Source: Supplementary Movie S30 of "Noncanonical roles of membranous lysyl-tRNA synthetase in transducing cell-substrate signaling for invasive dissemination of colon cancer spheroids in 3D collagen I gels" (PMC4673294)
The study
The authors embed spheroids of human colon cancer cells in 3D collagen I gels and film them, to test what lysyl-tRNA synthetase (KRS), and signalling through ERK and the adhesion protein paxillin, do in the behaviour of cells in the spheroid.

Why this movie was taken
It appears to belong to a set (Movies S25 to S30) of HCT116 spheroids, either KRS-expressing or with KRS stably knocked down by shRNA, the latter with stable transfection of ERK, paxillin or both. Which of these conditions is shown here is not certain. Single greyscale transmitted-light panel, no fluorescent marker. Collagen I is at 2 mg/ml in the companion movies. Imaging began about 3 h after embedding; the printed clock runs from 00:00 to 001:02:59, read as 1 day 2 h 59 min (about 27 h). The frame interval is unsure. Scale bar 40 µm.

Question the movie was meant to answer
How do the cells of the spheroid behave over about a day in the collagen gel, and do their positions relative to the spheroid change?

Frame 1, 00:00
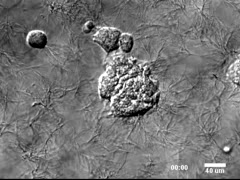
A colon cancer (HCT116) spheroid sits in a fibrillar collagen I gel, where holding together competes with invading. Cadherin junctions normally bind these epithelial cells to one another, while integrins grip collagen and recruit paxillin, linking the fibres to actomyosin and to ERK signalling. A cell leaves when traction and protrusion at the matrix overcome its junctions. KRS, besides charging tRNA with lysine, can act at the plasma membrane to support laminin receptor and integrin signalling, as known from other work. The experiment asks whether losing KRS keeps cells in the spheroid, and whether ERK or paxillin restores escape; which condition this is remains uncertain.

About 3 h after embedding, the spheroid is a compact mass roughly 115 µm across, its cells closely packed, with lobes and clefts suggesting incompletely merged groups. A smaller angular cluster and a rounded body lie against one pole, with a small round cell beyond. The cluster's pointed corners suggest tension or early attachment to collagen, but one frame cannot show whether these cells are leaving, joining or were embedded there. A smooth, round body about 35 µm wide lies apart, large for one HCT116 cell and so perhaps a small aggregate. Fibres touch the spheroid margin, but no long invasive strands extend from it yet.

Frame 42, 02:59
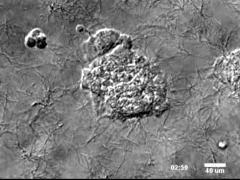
The spheroid is spreading onto the collagen as a cohesive group, widening from about 115 to 160 µm in three hours, while the gel itself is being drawn in. HCT116 cells need most of a day to double, so growth cannot explain this; cells are probably flattening and pulling outward through integrins. A bright particle in the gel below the space between the two spheroids moves about 12 µm toward that space, mostly in the first hour, while fibres on the far side barely move. Other spheroids also draw collagen in before their cells migrate (PMC11069407). Within the first hour the deep clefts smoothed and a pointed corner appeared in line with a collagen fibre, its straight flanks suggesting actomyosin tension. That corner has since broadened into a lobe as several cells apparently advanced together. The neighbouring spheroid also comes closer, by spreading and perhaps by being carried with the gel.

The angular cluster first rounded, then spread a thin skirt away from its neighbour while closing against the spheroid, so it appears to be joining rather than leaving. The small round cell sits farther out on a thin tether. The isolated body stayed smooth until late, then became three-lobed: multipolar division of a giant cell, death-related blebbing, or a rearranging aggregate remain possible. No cell clearly leaves the spheroid.

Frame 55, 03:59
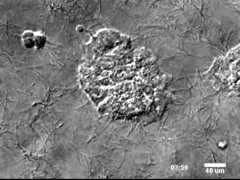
The spheroid keeps spreading as a connected sheet, now about 175 µm across, and is taking in the cluster at its pole. The cleft between them has largely lost its sharp outline, so the cells are probably building cadherin contacts there, though a ridge still marks part of the seam. The square-cornered lobe has lost its corners. Beside it, a thin flap first bulged between the lobe and the next corner, then became a straight edge, consistent with actomyosin tension between two adhesion points. Opposite, cells push short, uneven protrusions into the gel.

The neighbouring spheroid has extended a pointed process toward this one, possibly guided by collagen fibres, but no cell has detached from either.

The isolated body's three lobes persist, now as a pair plus one, with brief or short spikes. Stable, similar-sized lobes weaken the blebbing explanation and favour tripolar division or a loosening aggregate. The tethered small cell has barely moved.

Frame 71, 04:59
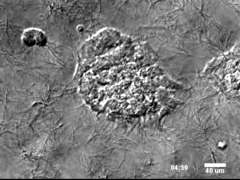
The spheroid is becoming polarised as it spreads: cells on the flank facing its neighbour have formed two pointed protrusions, mostly in the last half hour, taking its width to roughly 195 µm. The points probably mark strong integrin grip on collagen, and shorter spikes nearby line up with fibres. Their bases remain broad and continuous with the mass, so this is collective advance, not escape.

On the opposite flank a thin, smooth-edged flap has spread beside the seam with the absorbed cluster, probably a lamellipodium-like sheet. The cluster's curved skirt filled in first, making one nearly continuous margin. The taut straight edge has rounded as cells filled in behind it. The neighbour's slender process has become a broad corner.

The small round cell stays put although its tether is no longer visible, so it was probably not being pulled in. The isolated body has gone from three lobes to two under a smooth shared outline; this favours a compacting aggregate over completed tripolar division, though failed cytokinesis remains possible.

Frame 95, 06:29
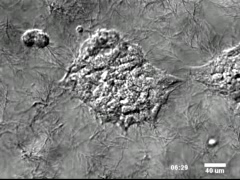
The two spheroids are reaching for each other and pulling the collagen between them inward, while this one gathers its advance into a single front. By 05:29 its upper point had lengthened into a tapered process, joined by a fine straight strand to the tip facing it. The strand was gone by 05:59; it was probably a tensed collagen fibre or thin cell process that let go or left focus. From 05:29 to 06:29 fibres on one side of the gap shift about 5 µm and on the other about 3 µm, both toward it, while fibres beyond the opposite pole stay still. This supports active traction on the matrix. In other systems, contracting cell clusters align collagen into dense bands along which cells leave (PMC11244807), which may be what guides these tips.

By 06:29 cells had filled the gap between the two points, leaving one broad-based apex with inward-curving edges, as expected of actomyosin cables under tension. The neighbour sends two processes to within about 20 µm. At the opposite pole the thin flap receded, then cells drew out a sharp corner, stretching the spheroid to about 230 µm. Junctions still hold every visible cell. The isolated body remains two-lobed and has not spread.

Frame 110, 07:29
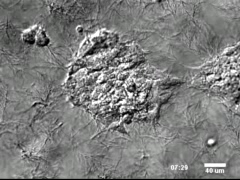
A cell at the spheroid's lower margin now looks like the first candidate for individual invasion. By 06:59 the short spike there had become a forked protrusion, with one long, thin arm lying along a collagen fibre already visible at 06:29 and a shorter foot. By 07:29 the foot had broadened into a triangle. Integrins probably grip the fibre and guide the arm, as in contact guidance, but a rounded cell body at its base still touches the mass, so this is protrusion, not escape.

Other attachments are giving way. The sharp corner opposite the neighbour pulled back into a short, taut edge by 06:59, then rounded, consistent with released adhesions and actomyosin recoil. The apex facing the neighbour has frayed into several points but gained little ground, and the spheroids remain apart.

The isolated body has a deeper cleft and rough, knobbly lobes, which weakens my compacting-aggregate reading; loosening cells, division or blebbing remain possible.

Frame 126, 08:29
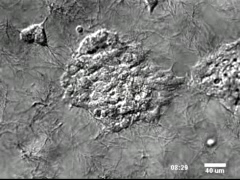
The spheroid has taken back its first candidate for escape. By 07:59 the forked cell at the lower margin had lost its triangular foot and thickened. By 08:29 neighbours filled the space behind it, leaving a continuous, bulging margin with only a short spike on the fibre. Cell-cell junctions probably held while its adhesions turned over, so individual protrusion became collective advance. Overall width stays near 230 µm.

The isolated body has now gripped the matrix: a spike appeared by 07:59, then lengthened along nearby fibres as the body became triangular with straight, taut edges and a shallower cleft. This argues against death-related blebbing; its knobbly phase was probably active membrane before attachment.

The facing apex has sent out thin, curved spikes, while the neighbour's long process has given way to a broad front. The gap is now roughly 10 µm, but contact is not certain. A pointed cell or process has entered from above; its origin is unseen.

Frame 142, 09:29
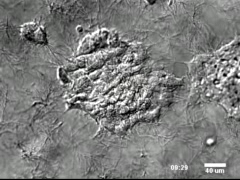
The spheroid's rear, away from its neighbour, is becoming active while its overall width stays near 235 µm. A bright rim there by 08:59 had become, by 09:29, a smooth, sharply outlined oval bulge protruding past the old margin. It may be a marginal cell rounding, perhaps for division, or a thick protrusion; no chromosomes are resolved, and it still touches the mass. Below it, cells have stretched into a pointed corner, and the margin curves inward between this and the lower spike, as expected of actomyosin tension between two adhesions. Nearby cells look more elongated, roughly along the axis toward the neighbour, suggesting pull transmitted through junctions.

The isolated body has lost its long upper spike and taut triangular shape, becoming rounder and fringed with short spikes, so its grip was transient. The neighbour's front has flattened into a thin, broad edge, and a fine strand spans the gap above the apex, but fusion is not evident. The pointed cell above has largely withdrawn from view.

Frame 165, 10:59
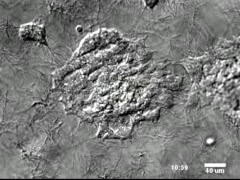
The spheroid is turning local bulges and spikes into broad sheets, filling the bays between them. By 09:59 the rear oval bulge had flattened into a short, blunt process. No daughter pair appeared, so a thick protrusion now seems likelier than a dividing cell. Cells then spread thinly between this process and the lower corner, which lost its sharp point by 10:29. By 10:59 the notch beside the absorbed cluster had also filled, leaving one smooth margin, so the merger looks nearly complete.

At the lower margin, the spike's cells advanced as a thin lobe about 65 µm wide, its straight outer edge between two corners suggesting actomyosin tension between adhesions. Overall width is near 245 µm, and no cell has left.

Facing the neighbour, thin cell edges now curve around a small cell-free pocket and appear to touch, though one focal plane cannot confirm junctions. The isolated body has regripped: it is block-shaped with sharp corners, at least one in line with a fibre, and its cleft is gone, again favouring a compacting aggregate.

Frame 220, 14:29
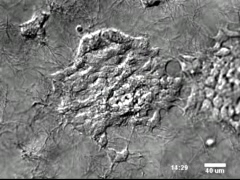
A cell group at the spheroid's lower margin is now breaking away, the strongest escape event so far. By 11:29 a gap behind the thin lobe had left its outer part as a bar held by side strands. The bar thinned, and by 14:29 a star-shaped cell lay tens of micrometres out, joined to the mass by a taut strand about 40 µm long. Traction at its collagen-anchored tips probably outpulled its junctions. The strand may be a retraction fibre or thin process, so detachment is incomplete.

The spheroid is also proliferating. On the upper flank a spread marginal cell rounded at 11:29 and was a smooth sphere about 20 µm wide at 11:59. By 12:29 two smaller touching spheres, each about 13 µm, had replaced it, and they had flattened by 12:59. This order and pace are those of mitotic rounding, cleavage and respreading, though chromosomes are not resolved. Another cell inside the mass stayed round from 11:29 to 12:59 without resolved daughters.

Toward the neighbour, cells have closed the pocket into a smooth circle about 28 µm wide, suggesting tension around its rim. The isolated body sent out a knob that lengthened into an arm, drawing the block into an elongated shape; it probably contains a motile cell.

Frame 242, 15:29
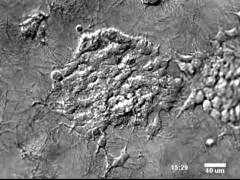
The escape at the lower margin is now drawing in a second cell. The star-shaped cell's long strand to the mass has faded, leaving a short spike on the cell that suggests the tie thinned or let go. Meanwhile the margin's corner cell has narrowed and stretched outward until its tip meets, or nearly meets, the star cell's other arm. The two may be keeping a contact, or the second may be following fibres already under tension, so this looks like a loose chain rather than clean single-cell escape. Nearby, another marginal cell hangs on a narrow neck with its outer end spread.

At the rear, a pointed process gave way by 14:59 to a sphere about 20 µm wide, still present at 15:29. Mitotic rounding is likely, as in the upper-flank cell that rounded and then became two, though no chromosomes are resolved.

Toward the neighbour, the circular pocket first narrowed, then became angular and poorly outlined, so tension around its rim is probably no longer even. In the isolated body, a cleft has opened by 15:29 between the arm-bearing part and a rounder lobe, so its cells have begun to part.

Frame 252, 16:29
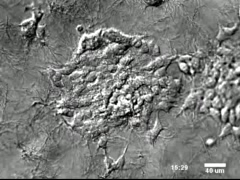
The cells escaping at the lower margin are still tethered to the spheroid. By 15:59 the second cell had begun to shorten, and it is now a compact body near the mass, joined to the star-shaped cell by a thin strand. The star cell has become V-shaped, its other arm lengthening back toward the mass with a faint line beyond it. The long tie I thought had thinned or let go therefore probably persisted, or that route was reused. Nearby, the narrow-necked cell has drawn in to a slim triangle on a fine tip, as if close to separating.

At the rear, two smaller round bodies, each about 14 µm wide and side by side, had replaced the sphere by 15:59. By 16:29 they had flattened into a pointed, thin-rimmed patch. The cell has therefore probably divided, its daughters regaining adhesion within half an hour, although chromosomes are not resolved.

Toward the neighbour, a marginal cell has stretched along the pocket's upper edge and now appears to bridge the two spheroids. The neighbour's facing edge has begun to round up at the same time. The isolated body has sent a new arm upward and its lobes have separated, so it looks like a loosening group of motile cells rather than a compacting aggregate.

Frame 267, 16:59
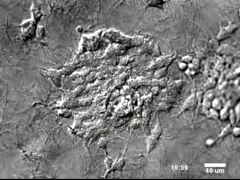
The link between the two spheroids has given way. The marginal cell that seemed to bridge the pocket now ends in a free point, with a narrow gap beyond it. The neighbour's edge there, where one body was already round at 16:29 while the bridge still held, is now a cluster of about four bright, round bodies. Rounding may have removed the adhesive edge the bridge held on to, since it began first; the cluster may be blebbing, dying or dividing cells, which shape alone cannot separate.

At the lower margin, the narrow-necked cell has lengthened rather than let go. Its outer end advanced about 15 µm and broadened while its neck still meets the mass, so the front probably gains grip on collagen faster than the rear releases.

The star-shaped cell now shows two bodies with a cleft between them, so it may be a pair, by recent division or two cells travelling together; its outer process persists, as do the ties to the mass.

At the rear, the patch formed by the probable daughters has pulled into a sharper triangle with spikes in the gel. The isolated group's upward arm has lengthened.

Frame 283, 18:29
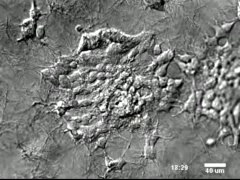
The lower-margin cell is crawling outward while paying out a long tail. By 17:29 its body had moved down as its neck thinned, and by 18:29 it is a blocky front with a side process along fibres, still tied to the mass by a fine strand. Its front traction seems stronger than its rear release, so escape remains incomplete. The star-shaped pair has flattened and keeps its ties.

The neighbour's round bodies respread into points from 17:29, which argues against death for at least some and favours reversible rounding. Pointed edges again nearly close the pocket from both sides, though a junction is not evident.

Elsewhere the sheet is loosening. On the upper flank, a cell-poor cleft has opened between a taut, pointed corner and the bridging cell, with a small rounded cell at its edge. At the rear, cells filled in behind the triangle while its spikes shortened, and lower down an oval cell was gathered into a compact knot. Overall width, roughly 265 µm, is little changed, so this is mostly rearrangement.

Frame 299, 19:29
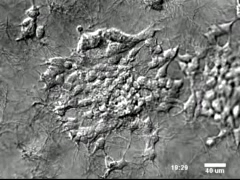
The spheroid's margin is splitting into separate leading points while its centre stays packed. On the upper flank, the taut corner has drawn out over the hour into a long, tapering arm with a bent tip in line with fibres, while the cell-poor cleft beneath it remains open. Traction there probably stretches the cells faster than neighbours fill in behind. The bridging cell's tip has sharpened and now points outward rather than across the pocket, so the spheroids remain unjoined.

At the rear, the triangle split by 18:59 into two prongs with a notch between them. The compact knot below flattened again, and the straight strand joining it to the lower corner gave way to short spikes, suggesting that edge tension was released and protrusion resumed.

The lower-margin escapee now shows two bodies joined by a waist, so it may be two cells in file rather than one with a tail. The star-shaped pair keeps its ties. In the isolated group, the upward arm has thickened into a rounded body, probably a cell moving into it or contracting.

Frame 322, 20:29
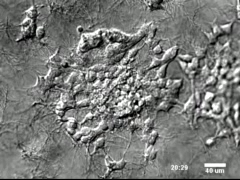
The spheroid's rear and lower flank are thinning into a network, with marginal cells pulling away from the packed centre while staying linked to it. By 19:59 a cell-free gap had opened behind the straight lower-rear edge. By 20:29 the edge cells had contracted into plump bodies, still joined inward by narrow bridges and elongated cells. Matrix grip probably holds the rim in place while actomyosin contraction stretches weaker junctions behind it, so gaps open without clear cell loss.

At the rear, the lower prong first lengthened into a point, then spread into a two-cornered, crescent-edged front, while the upper one became a thin, upturned spike. Protrusion is being redirected as adhesions turn over.

The upper-flank arm has lost its fine bent tip and thickened, and the bridging cell's point has blunted; the pocket stays open. In the cleft beside them the small angular cell has rounded into a smooth sphere about 15 µm wide with no spread attachments, so it has probably lost its grip, whether to divide or to die. The lower-margin escapee's two bodies are now rounder and more distinct, strengthening the two-cells-in-file reading. The star-shaped pair remains tethered, and the isolated group changed little.

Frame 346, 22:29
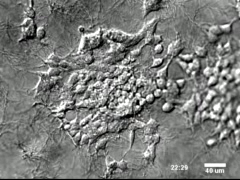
The flank facing the neighbour has abruptly lost its sheet-like spread. Its margin was still broad at 21:59, but by 22:29 several cells there had become smooth spheres, one about 20 µm wide and nearly isolated. The near-simultaneous change suggests that adhesions were released and cortical contraction took over; division or early death is possible for some, since neither daughters nor chromosomes are resolved. Rounding is also more widespread in the neighbour. The cell in the upper cleft has now stayed round for two hours, long for an ordinary division, so it may be stalled, detached or dying.

At the lower margin, the star pair's tie had lost its visible link to the mass by 21:29, ending in a small knob, while a rounded cell appeared at the margin just above. By 21:59 that cell was a spindle on the tie, and it then lengthened. A third cell is probably following the same track, which survived as a path even when it no longer looked like a continuous tether.

The lower-rear gaps mostly closed as cells packed in obliquely, leaving one round hole about 20 µm wide. My network reading there was therefore a passing state, and cohesion remains. The rear has sent out a fan of spikes. The isolated group changed little, its rounded upper cell still stacked on the anchored one.

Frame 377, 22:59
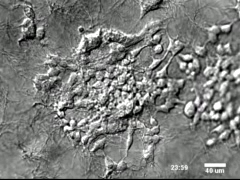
The rounding on the flank facing the neighbour has largely reversed. By 22:59 the largest sphere had sagged into a dome, by 23:29 it was a wedge, and by 23:59 it is a thin, pointed sheet continuous with the mass. The chain of spheres beside it has also become irregular. This weakens the early-death reading: these cells probably relaxed cortical tension and rebuilt adhesions, perhaps after division, though no daughters are clear. Across the gap, one of the neighbour's angular cells did the opposite, becoming a smooth oval about 28 µm long between 23:29 and 23:59; mitotic rounding is likely, but chromosomes are not resolved.

The rear has withdrawn its fan of spikes into short, rough knobs. The round hole at the lower rear became a slit by 22:59, and edge cells there rounded up, suggesting that rim tension was released.

On the star pair's tie, the spindle has stretched farther outward, supporting a third cell following that track. Around the pocket, cells have lengthened into parallel strands, but the spheroids have not clearly fused.

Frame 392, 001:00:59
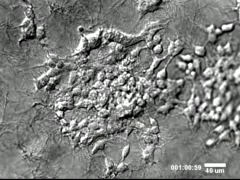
A cell at the lower margin has made the clearest break from the spheroid so far. The third cell on the star pair's track still stretched back to the mass at 23:59; by 24:29 its rear had let go and its body had contracted forward, and at 24:59 it is a compact leaf-shaped cell, still tied to the pair but roughly 20 µm from the mass. Rear adhesions and junctions probably yielded to actomyosin pull, though a thread out of focus could persist.

Across the gap, the neighbour's smooth oval became a knot of small round bodies by 24:29, then an irregular, pointed patch. Division with blebbing and respreading fits best, but no daughter pair is certain. A thin process from this spheroid now appears to meet it.

Beside the pocket, one cell has drawn into a teardrop on a stretched neck. The rear has regained spikes and a blunt finger, with two small round profiles side by side, possibly daughters or vacuoles.

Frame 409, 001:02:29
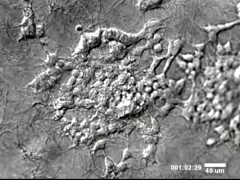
The two spheroids are now linked by cells rather than merely facing each other. On the lower side of the gap, the thin process seen at 24:59 had become a continuous curved edge by 25:29, and by 26:29 it is a broad band with inward-curving margins, as expected of cells under tension between two anchored masses. Cadherin junctions probably hold it, though one focal plane cannot prove this.

Beside the pocket, the teardrop cell rounded by 25:29 as its neck disappeared, then stretched back along the same route into a long strand by 26:29. It probably released, then regained grip along a preferred path. Across the gap, the neighbour's block-shaped cell spread into a wedge linked to cells below, and its upper row of beads became a continuous, taut arm.

At the lower margin, the leaf-shaped cell shortened toward the pair, but a fine strand toward the mass makes my clear-break reading too strong. The rear's blunt finger widened into a pointed, spiky sheet.

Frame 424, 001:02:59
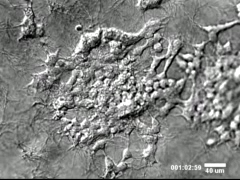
The spheroid ends the movie as a spread, tethered network, and this last half hour brings only small adjustments. The band on the lower side of the gap persists with its inward-curving margins, so the link to the neighbour holds for now, though junctions cannot be proved in one focal plane. The teardrop cell's strand stays stretched, and the neighbour's taut arm and the wedge joined to it from below are nearly unchanged, so these tensions are probably balanced. At the rear, spikes have sharpened with a concave edge between them, probably where actomyosin tension spans separate collagen adhesions.

At the lower margin, the leaf-shaped cell keeps a fine strand toward the mass. The thin line running from its group toward the neighbouring escapee had a visible stretch beside the star cell hours ago, so it is more likely a collagen fibre or long-lived process than a new link. The sphere in the upper cleft is still round more than six hours after it rounded, so it has probably lost adhesion for good or died.

Over about 27 h, the movie therefore shows strong spreading and tethered outward migration, but no unequivocal detachment. Without a matched control or known condition, this cannot be assigned to KRS, ERK or paxillin.

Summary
HCT116 cells in this spheroid balance two pulls. Junctions, probably cadherin-based, hold neighbours together, while integrins probably grip collagen and transmit actomyosin traction. The gel reports that traction: a particle beside the gap to the neighbouring spheroid moved about 12 µm inward by 02:59, and fibres on both sides of the gap converged on it by 3 to 5 µm from 05:29 to 06:29, while fibres beyond the opposite pole stayed still. At first, traction spread the mass without breaking it. It widened from about 115 µm at 00:00 to 230 µm by 06:29, absorbing a nearby cluster. This was too fast for growth and is probably mostly flattening. Early protrusions were reabsorbed, as at 07:29 to 08:29, so junctions then held while adhesions turned over.

From about 11:29, traction locally exceeded cohesion. A thin lobe opened into an arch, leaving a star-shaped cell on a tether by 14:29, and further cells followed. Marginal cells also divided, probably at least twice (11:29 to 12:59 and 14:59 to 16:29). From 18:29, clefts and gaps opened and partly refilled, while marginal cells alternated between stretching and rounding. Cells formed a band to the neighbouring spheroid by 26:29. At about 27 h, a packed centre remained inside a frayed rim, with outlying cells still tethered. No KRS, ERK or paxillin activity was measured, so their roles here come from other work.

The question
The movie answers partly. The cells spread and rearranged, and some changed position. At 00:00 and 07:29 all visible spheroid cells remain with the mass, but at 15:29, 20:29 and 001:02:59 lower-margin cells lie tens of micrometres outside it. They moved outward in loose chains. Most kept a visible tie; one showed none at 24:29 and 24:59, but a strand was visible again by 25:29, so this is tethered dissemination, not proven detachment. Most of the centre stayed packed, although individual cells there could not be tracked. One focal plane hides escape above or below. Spreading is not inevitable in this set: of five companion movies, two show spheroids that stay compact for over a day and three show ones that spread and fray like this one. Their conditions are also uncertain, and the gel of the compact ones looks less fibrous, so the movie cannot say what KRS, ERK or paxillin contributes.

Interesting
1. Cells reuse escape routes. A third cell followed the star pair's tie (21:29 to 24:59), even though that tie had lost its visible link to the mass at 21:29. This suggests that leaders leave aligned collagen or membrane tracks. Moderately sure of the following, unsure of the cause. Test with membrane labels, collagen reflection imaging and laser cutting of the strand.

2. Rounding has several outcomes. Two marginal cells rounded, became two smaller spheres and respread, as in division. Facing-flank cells rounded almost together, then the largest respread without clear daughters (22:29 to 23:59). Others stayed round: a cell in the upper cleft from 20:29 to the end, and bodies in the neighbour beside the pocket, which rounded by 16:59, became angular, then were round again from about 22:29. Quite sure of the different outcomes, unsure why the group rounded together; contractility, adhesion loss and clustered mitoses are possible. Test with a histone reporter, RhoA biosensor, caspase dye and ROCK inhibition.

3. The absorbed cluster's outer margin stays smooth and compact (15:29 to 001:02:59), while other flanks fray. Its cells may have stronger junctions or a supracellular actomyosin cable, or meet less favourable collagen. Confident of the difference, but this is one spheroid. Test by imaging E-cadherin and myosin, mapping fibres, and merging differently labelled clusters.

